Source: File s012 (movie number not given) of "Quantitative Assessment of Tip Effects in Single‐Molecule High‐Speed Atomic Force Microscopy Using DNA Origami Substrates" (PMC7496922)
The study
The authors use a DNA origami single-molecule assay to measure whether, and how much, the rapidly scanned AFM tip affects protein-ligand binding, using streptavidin and biotin at different line rates and set point ratios.

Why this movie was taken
It is one of a series of continuous recordings at different scan settings. Triangular DNA origami lie on mica in liquid with excess streptavidin, incubated for at least 1 h before imaging. Each triangle carries a single biotin in the centre of each of its three trapezoids (monodentate sites) and biotin pairs towards the corners (bidentate sites). Bound streptavidin appears as bright spots on the triangles. No cells or fluorescence; the false colour presumably shows height, brighter being higher. Single panel, about 1 x 1 µm, free amplitude 3.3 nm. The printed clock runs from 8 to 605 s, about 8.5 s per frame, which fits a 60 Hz line rate at 512 lines; the set point ratio (0.7, 0.8 or 0.9) is unsure. Scale bar 200 nm.

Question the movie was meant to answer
Does streptavidin occupancy of the single-biotin and paired-biotin sites change during continuous scanning, and do the two kinds of site differ?

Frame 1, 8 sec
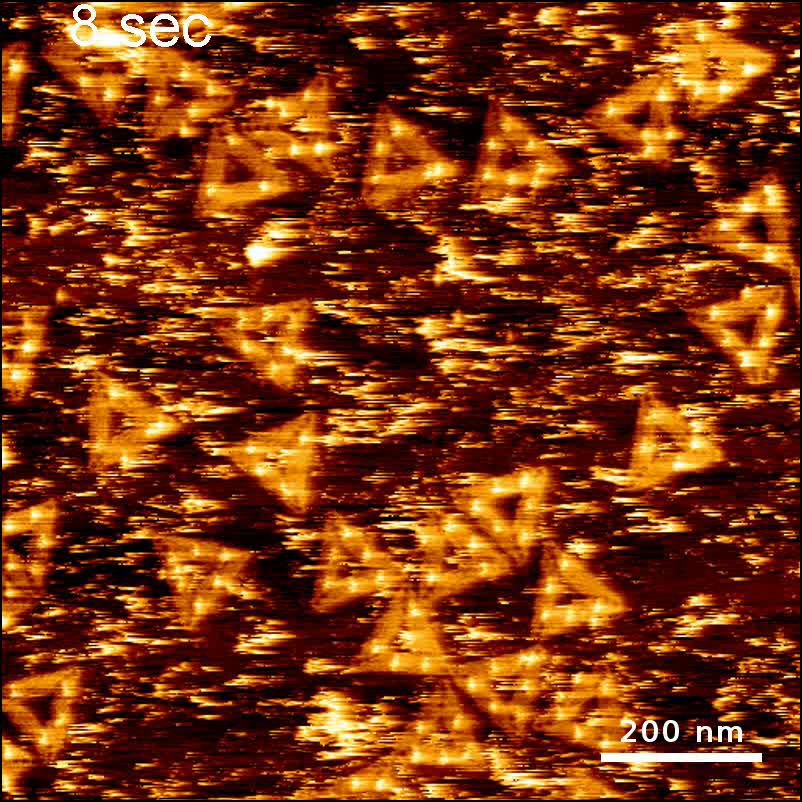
Each triangle is a Rothemund-type DNA origami, a sheet of crossed-over helices folded into three trapezoids and held flat on mica, probably through divalent cations. It presents biotins at known positions: one at the centre of each trapezoid and a pair towards each corner. Streptavidin is a tetramer with four biotin pockets, so it can grip a single biotin through one pocket or bridge a pair through two. In solution the single bond has a dissociation constant near 10^-13 M and lasts about ten days (PMC11475364). Spontaneous loss over ten minutes should therefore be rare, and a bridged protein that loses one bond stays tethered and can rebind. The experiment asks whether repeated tip impacts speed up release, and whether the second bond protects against it.

The two kinds of site already differ at the start. On ten triangles clear enough to count, 29 of 30 corner (paired) positions carry a compact, taller spot, but only 14 of 30 mid-side (single) positions do. This fits weaker one-pocket binding, or missing or inaccessible single biotins. The mica between them is covered in short streaks along the scan lines, probably loosely adsorbed streptavidin moving or being pushed between passes. This free pool could refill emptied sites, so any occupancy change will reflect both loss and rebinding.

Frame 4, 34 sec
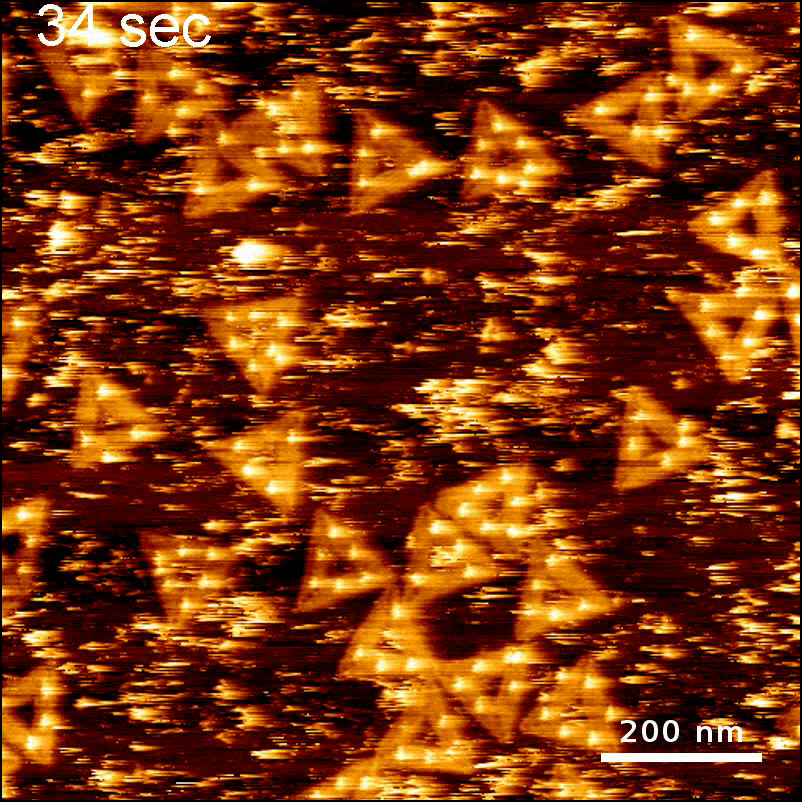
Streptavidin on the origami stays put through these first few scans, while the protein on the bare mica keeps redistributing. On the two isolated triangles in the upper middle, compact spots recur at corresponding places on the frames in successive passes. Individual spots brighten or fade between passes by about as much as the imaging noise, so I cannot call a definite loss or refill at either single or paired sites. That is what slow spontaneous biotin release predicts, but a site emptied and refilled between passes would look the same.

Between the triangles, streaky clumps appear, shift and vanish from one pass to the next, although a few small ones hold their place for a pass. This fits weakly adsorbed streptavidin exchanging with solution or being swept by the tip; the frames cannot separate the two. The triangles largely keep their orientations and their places relative to one another, apart from a shared drift, so the DNA–mica attachment is withstanding the scanning too.

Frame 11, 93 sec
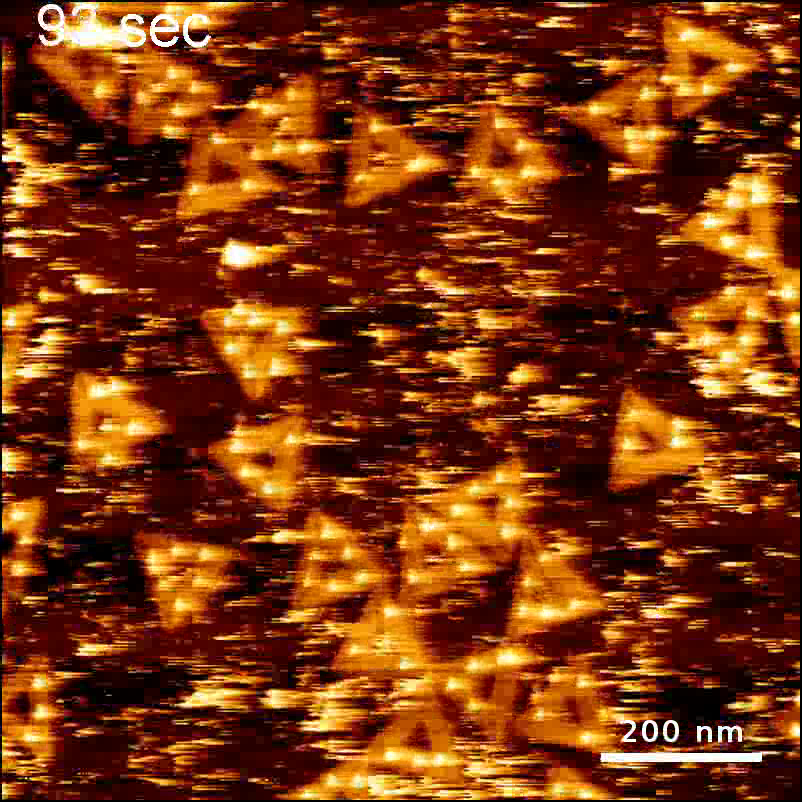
Single-biotin sites begin to empty while paired sites hold. Each spot returns at the same place on its triangle in successive scans, either mid-side (single) or near a corner (paired), so its valency can be inferred from geometry. Four mid-side spots disappear and stay gone for the rest of the interval: one on the left side of the left upper-middle triangle by 59 sec, one on the lower side of the right-hand isolated triangle by 68 sec, one on the left side of the right upper-middle triangle by 76 sec, and one on the base of the lower-central triangle by 85 sec. No corner spot is lost on the ten triangles that can be counted. One-pocket grip should be the easier to break, by the tip or by itself, and a bridging protein that loses one bond stays tethered. Release and blocked rebinding cannot be told apart here.

Streptavidin on bare mica keeps rearranging: the large central clump disperses and smaller patches form elsewhere. By 93 sec streaky material crowds the lower corner of a right-edge triangle, probably adsorbed protein, though local loosening of the DNA is possible.

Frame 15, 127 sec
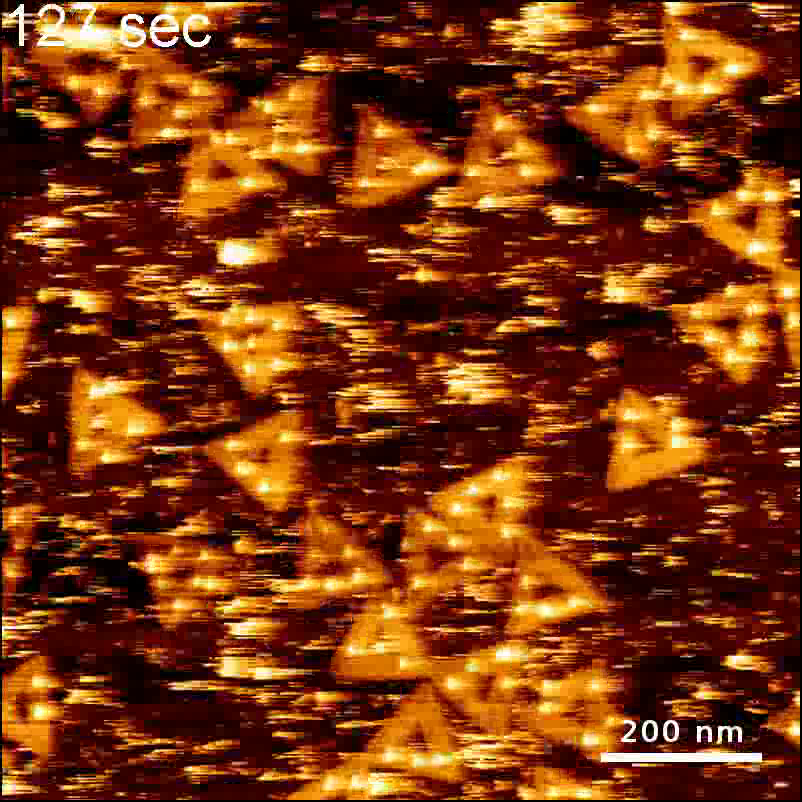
Losses continue at single sites and now reach paired ones. On the right upper-middle triangle the lower mid-side spot, still present at 93 sec, is gone from 102 sec, leaving that triangle one of its three single-site proteins but all three corner ones. On the triangle at the right of the central gap, the upper corner spot is gone by 127 sec, and the upper corner spot of the triangle left of the central cluster dims in the same scan. Two pockets therefore do not make a protein immovable, although most corner spots persist. The right-hand isolated triangle's lower side stays empty despite excess protein.

The right-edge triangle emerges with a clean lower corner, so the crowding there was probably transient adsorbed protein, not loosened DNA. In the central cluster, by contrast, an overlapping triangle loses its crisp lower outline in the last passes, perhaps because stacked DNA is less firmly held, or because loose protein obscures it.

On bare mica, patches still form and vanish between scans, whereas one tall object at upper left stays fixed, probably a firmly stuck aggregate.

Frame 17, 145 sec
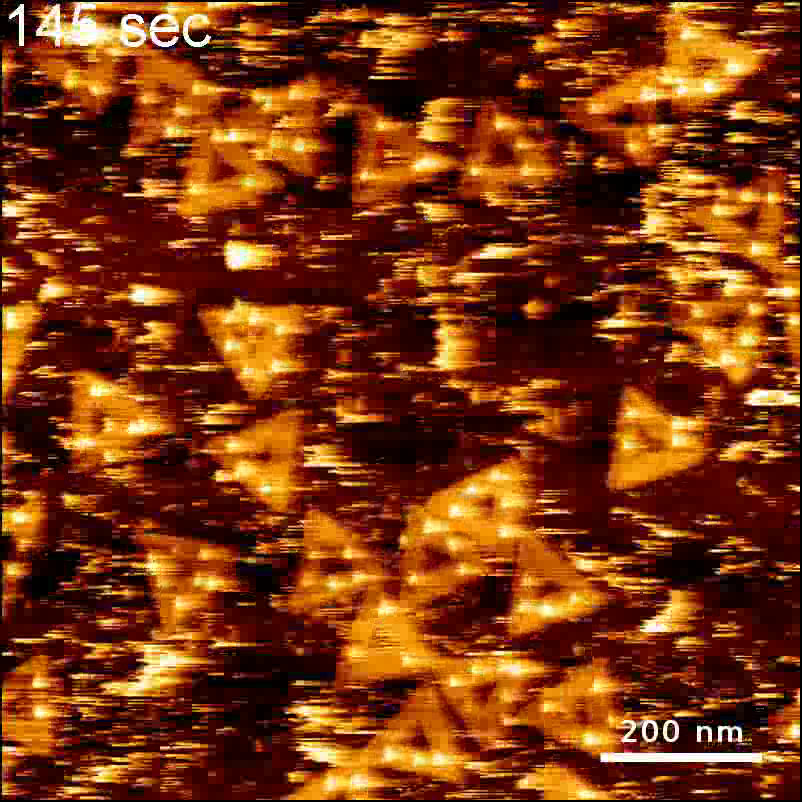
Paired sites lose protein and one origami turns on the mica within these two scans. The triangle left of the central cluster is without its upper corner spot at 136 sec, and the left-pointing triangle's upper base-corner spot is gone by 145 sec; both had been clear since the start. Release from both pockets is needed there, unless the protein or a biotin strand came off whole. The lower-central triangle has meanwhile turned by about 15° while its neighbours kept their poses, leaving its left side steeper, so some of its cation bridges to mica probably opened.

The right-hand isolated triangle's lower side remains empty while neighbouring spots persist, and so do the emptied mid-side positions of the upper-middle triangles. Loose protein gathers into larger clumps, including one between the upper-middle triangles, leaving barer mica between.

The central overlapping triangle regains much of its outline by 136 sec, so loose protein or transient lifting explains its blurring better than lasting DNA loss. At the upper right the lower partner of an overlapping pair looks broken across its body at 145 sec, but many upper triangles blur in that scan, so poor tip tracking could produce it.

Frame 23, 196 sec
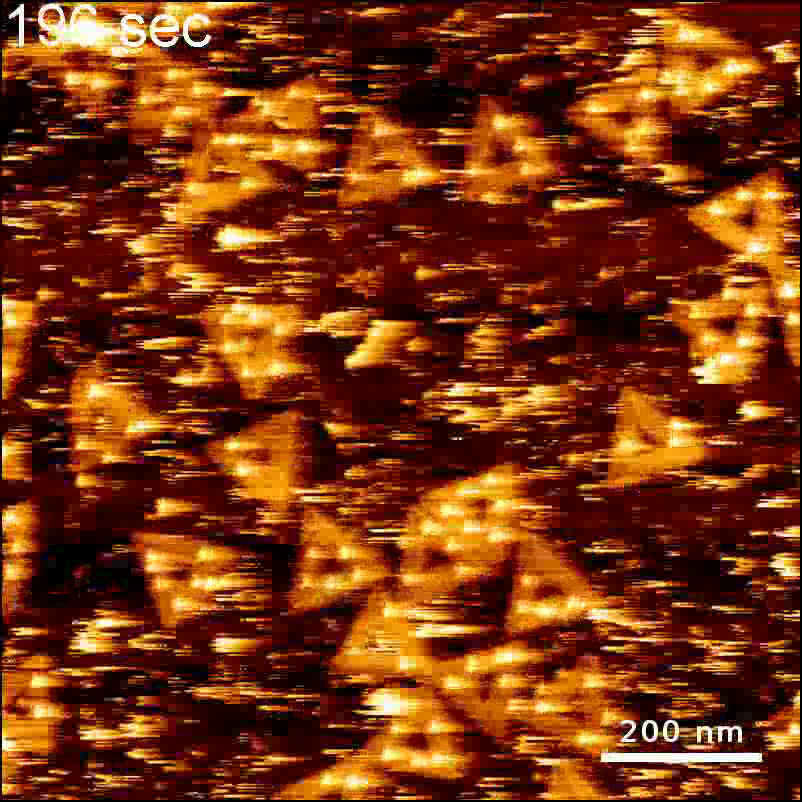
Paired-site losses reach their peak, and the displaced DNA returns. The left-pointing triangle loses its lower base-corner spot at 153 sec, leaving it one corner and one mid-side protein, and the faint upper corner spot of the right-hand isolated triangle fails from about 170 sec. By 196 sec, 24 of 30 countable corner sites are filled, against 29 at the start, and 9 of the 14 single sites that began filled still are. The single-site losses remain unfilled, including the right-hand triangle's lower side. Whether the tip or spontaneous release emptied these sites is not shown.

The lower-central triangle, turned about 20° at 170 sec, swings back to its first pose by 196 sec, so its hold on mica broke and re-formed without the sheet leaving. The upper-right triangle that seemed broken at 145 sec is again traceable around its central opening, which fits poor tracking or transient lifting.

Loose protein turns over much faster. A broad patch below the upper-middle triangles appears at 187 sec and is gone one scan later, while a sharper, taller clump appears near the field's centre, probably briefly clustered streptavidin or a passing aggregate.

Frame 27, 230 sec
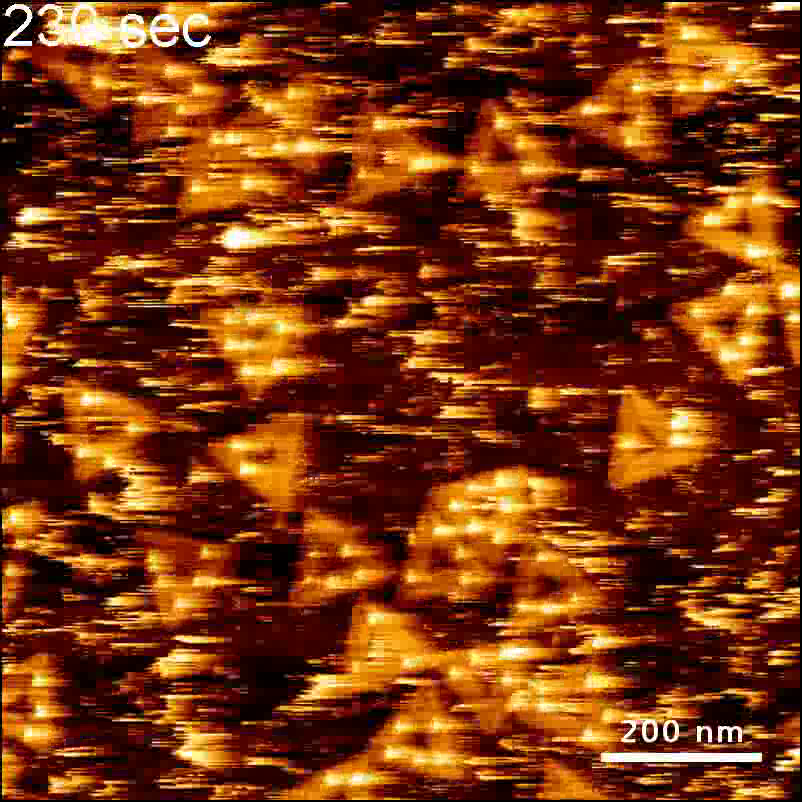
Loss and gain now both occur on one origami: the triangle right of the central gap loses its left mid-side spot at 204 sec, while its upper corner spot, absent since 127 sec, is back by 230 sec. A paired site refilling from the free pool, or by a protein still tethered nearby, fits; the single sites emptied earlier stay bare.

The lower-central triangle turns a second time. It holds its first pose through 213 sec, then its upper corner swings leftward over the next two scans, by nearly 20°, leaving one side nearly upright at 230 sec. The two poses recur, so divalent-cation bridges probably let go and re-form while neighbouring DNA limits how far it can go; tip drag may help. The overlapping triangle above it loses its sharp upper-right corner from 221 sec, which could be turning, folding or covering protein.

Streaky material builds up around the right corner of the right-hand isolated triangle from 213 sec, probably loose protein rather than new specific binding. On the mica, the sharp central clump is gone one scan after 196 sec, while the tall upper-left aggregate stays fixed.

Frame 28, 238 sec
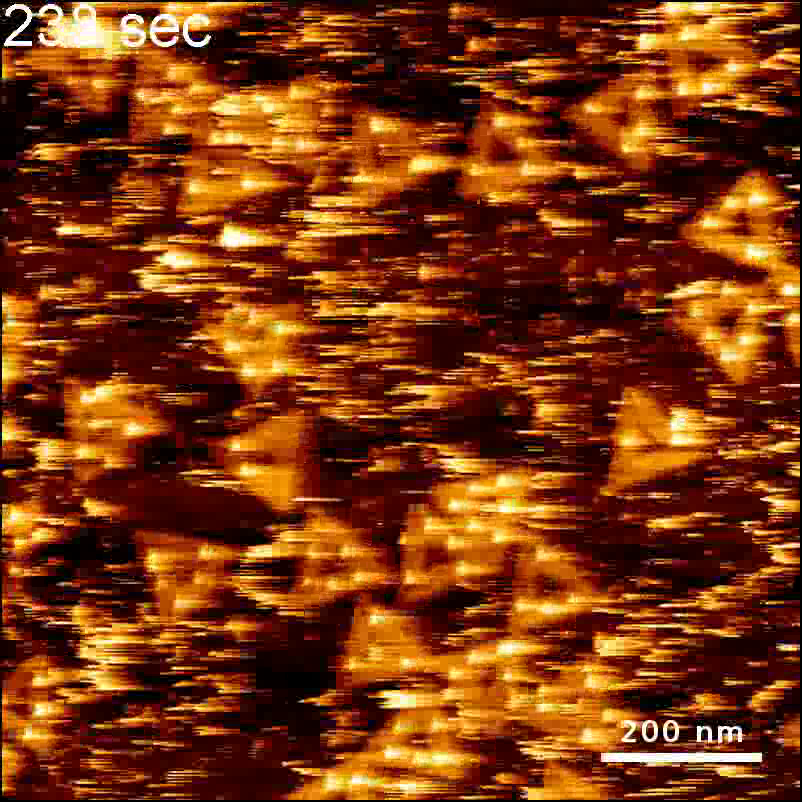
Streptavidin on the DNA stays bound through this scan while the loose pool on mica reorganises, so the two populations again separate by lifetime. The right-hand isolated triangle keeps the mid-side spot on its left and those near its right corner, with its lower side and upper corner bare. The left-pointing triangle keeps two spots near its tip, one at a corner and one mid-side, but both corners of its opposite side are smooth. Those two paired sites were filled until about 136–145 sec, so they are emptied sites rather than ones never loaded, and neither has refilled.

On mica, the patches below the left-hand triangle and beside the lower-central one disappear, while an arc of streaky material builds up against the neighbouring triangle's left side. This is probably weakly adsorbed streptavidin collecting at the DNA edge or dragged there by the tip, rather than new biotin binding.

The lower-central triangle roughly keeps its new pose, so its DNA may have re-anchored. The left edge of the overlapping central triangle is clearer again, making transient cover or lifting more likely than folding there.

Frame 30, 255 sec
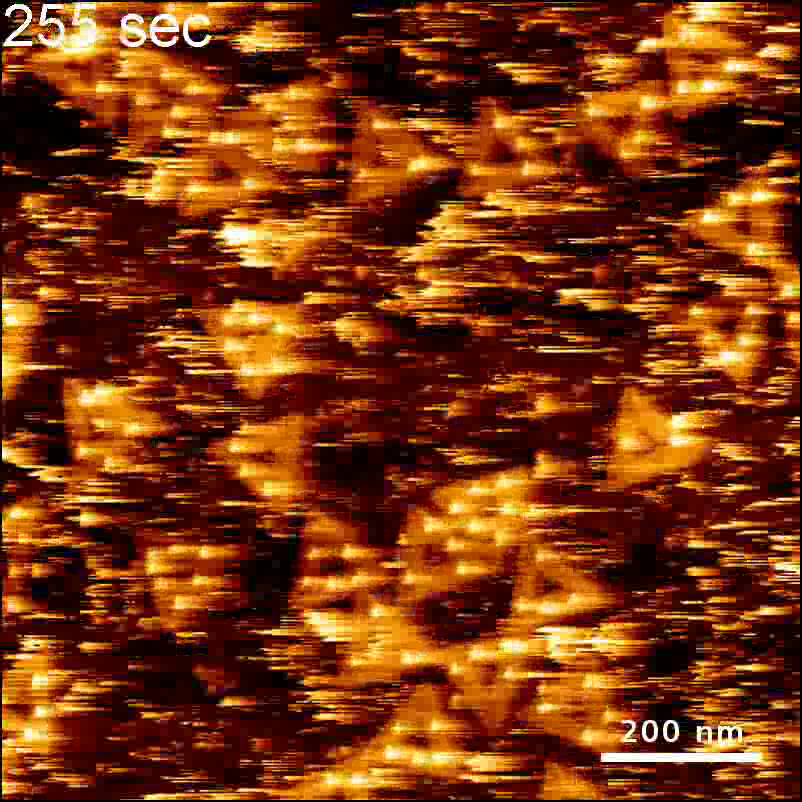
Streptavidin mostly keeps its biotins through these two scans, while one paired site may be refilling: a compact spot appears at the left-pointing triangle's lower base corner at 255 sec, where a paired site has stood empty since about 153 sec. One scan is too brief to separate rebinding from loose protein. The arc of protein beside the triangle left of the central cluster is gone by 247 sec, exposing a clean DNA edge, so it was transient adsorption or tip-dragged material. By 255 sec another clump covers that triangle's lower corner, and a patch below the upper-middle triangles spreads.

At the right-hand isolated triangle, the streaky material above its right corner thins by 255 sec, which supports reading it as loose protein. Its lower side is still without a spot.

The DNA is not fixed everywhere. The left partner of the upper-right pair turns by about 10° and shifts several nanometres away from its neighbour, while nearby triangles stay put, probably as some cation bridges open. The lower-central triangle holds its turned pose at 247 sec; its left side is obscured at 255 sec, most simply by the adjacent clump.

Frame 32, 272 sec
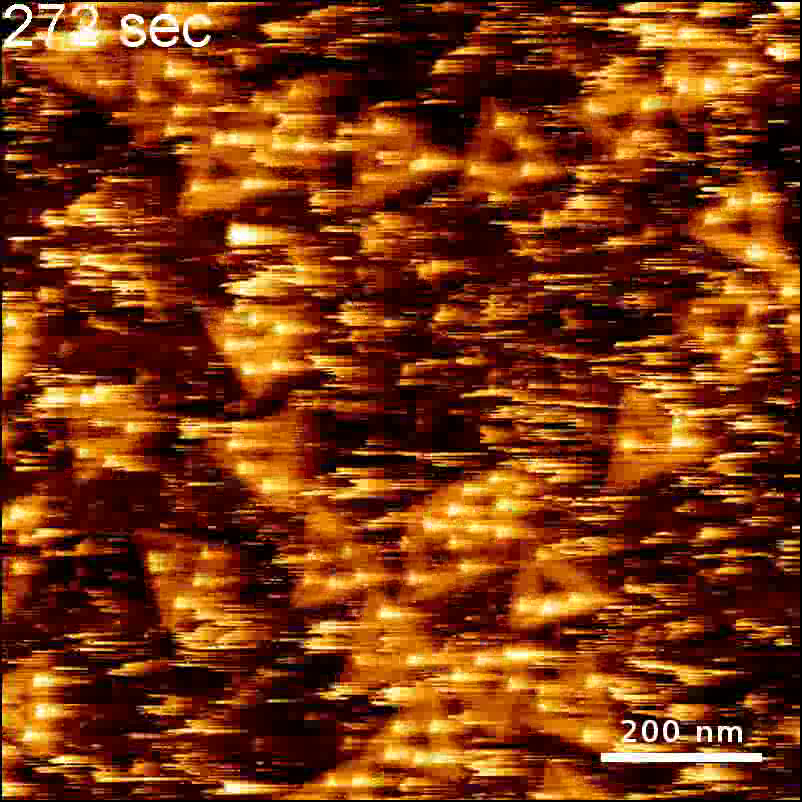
Streptavidin mostly keeps its biotins through these two scans, while the loosely adsorbed pool on mica redistributes around the DNA. The patch below the upper-middle triangles breaks up, and by 272 sec smaller streaky patches are spread through the central gap and another has formed left of the tall, fixed aggregate. Exchange with solution or tip dragging could both do this within one scan period.

The lower-central triangle's nearly upright left side is visible again at 264 sec, once the adjacent clump clears. Transient cover therefore explains its loss at 255 sec better than renewed DNA movement, and the turned DNA has probably re-anchored.

The right-hand isolated triangle keeps its left and right-corner spots, but its lower side still shows no clear refill. The left-pointing triangle's lower corner stays bright in both new scans, which makes protein binding there more plausible than I allowed. The signal is still too diffuse to separate specific rebinding from loose protein at the DNA edge.

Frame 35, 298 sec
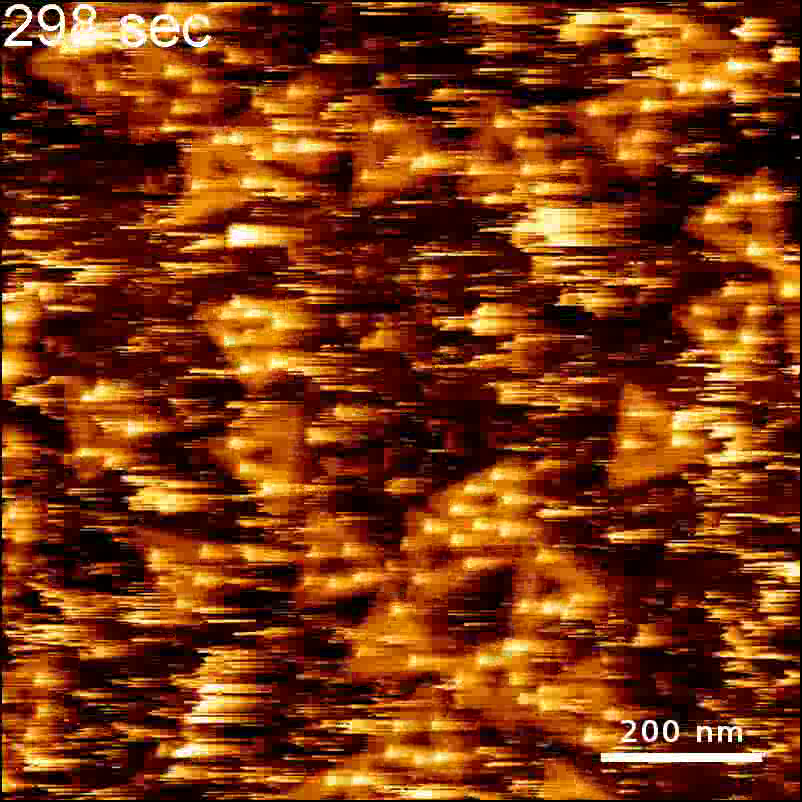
A paired site has probably refilled. The left-pointing triangle's lower base-corner spot stays in all three new scans and is compact by 298 sec, at the position emptied about 150 sec earlier, whereas its other emptied corner remains smooth. Bound protein from the free pool is the simplest reading. The right-hand isolated triangle keeps its left and right-corner spots, and its lower mid-side site is still unfilled.

The loose pool on mica collects into two large clumps. One beside the lower-left origami appears at 290 sec and persists, taller, at 298 sec; another swells beneath the right upper-middle triangle. Growth within one or two scans fits weakly adsorbed protein clustering or piling up under the tip; the tall upper-left aggregate stays fixed.

The crowded central DNA is less steady. The lower-central triangle begins to swing back from its turned pose, recovering about half of the turn by 298 sec, so it is still only partly anchored. The overlapping triangle's lower side fades from 281 sec, leaving a wider dark gap above the cluster below; local lifting or displacement is plausible, but this edge has recovered before.

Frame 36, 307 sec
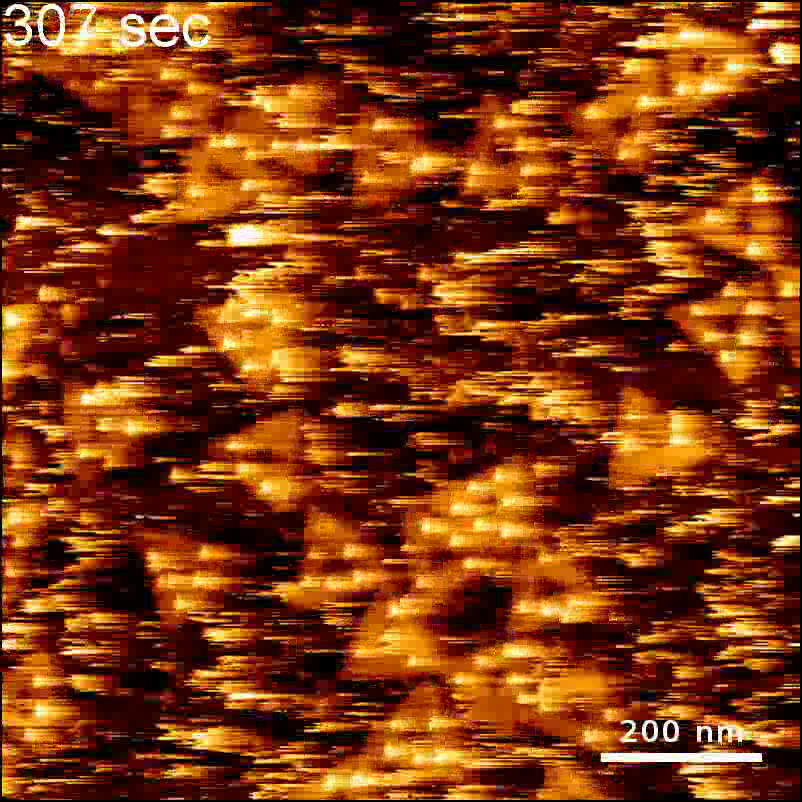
Streptavidin on the origami outlasts another wholesale turnover of the loose pool. Both large clumps, beneath the right upper-middle triangle and beside the lower-left origami, have gone within one scan, and smaller streaky patches now cross the central gap. Such brief lifetimes fit weakly adsorbed protein breaking up or being dragged by the tip, though the frames cannot show whether the new patches are the same material.

The right-hand isolated triangle keeps its left mid-side spot and a tall, elongated signal toward its right corner. That signal is two objects side by side in the preceding scans: one at the paired site, and one on the DNA edge just above it, at no expected site. Both outlast the streaks beyond that corner, and the lower side remains unfilled. The left-pointing triangle's lower corner stays bright, strengthening the case for bound protein there.

The triangle below the fixed aggregate has its central opening obscured, probably by transient protein. In the crowded cluster the dark gap persists, so the overlapping triangle's lower side has not clearly recovered, keeping local DNA displacement possible.

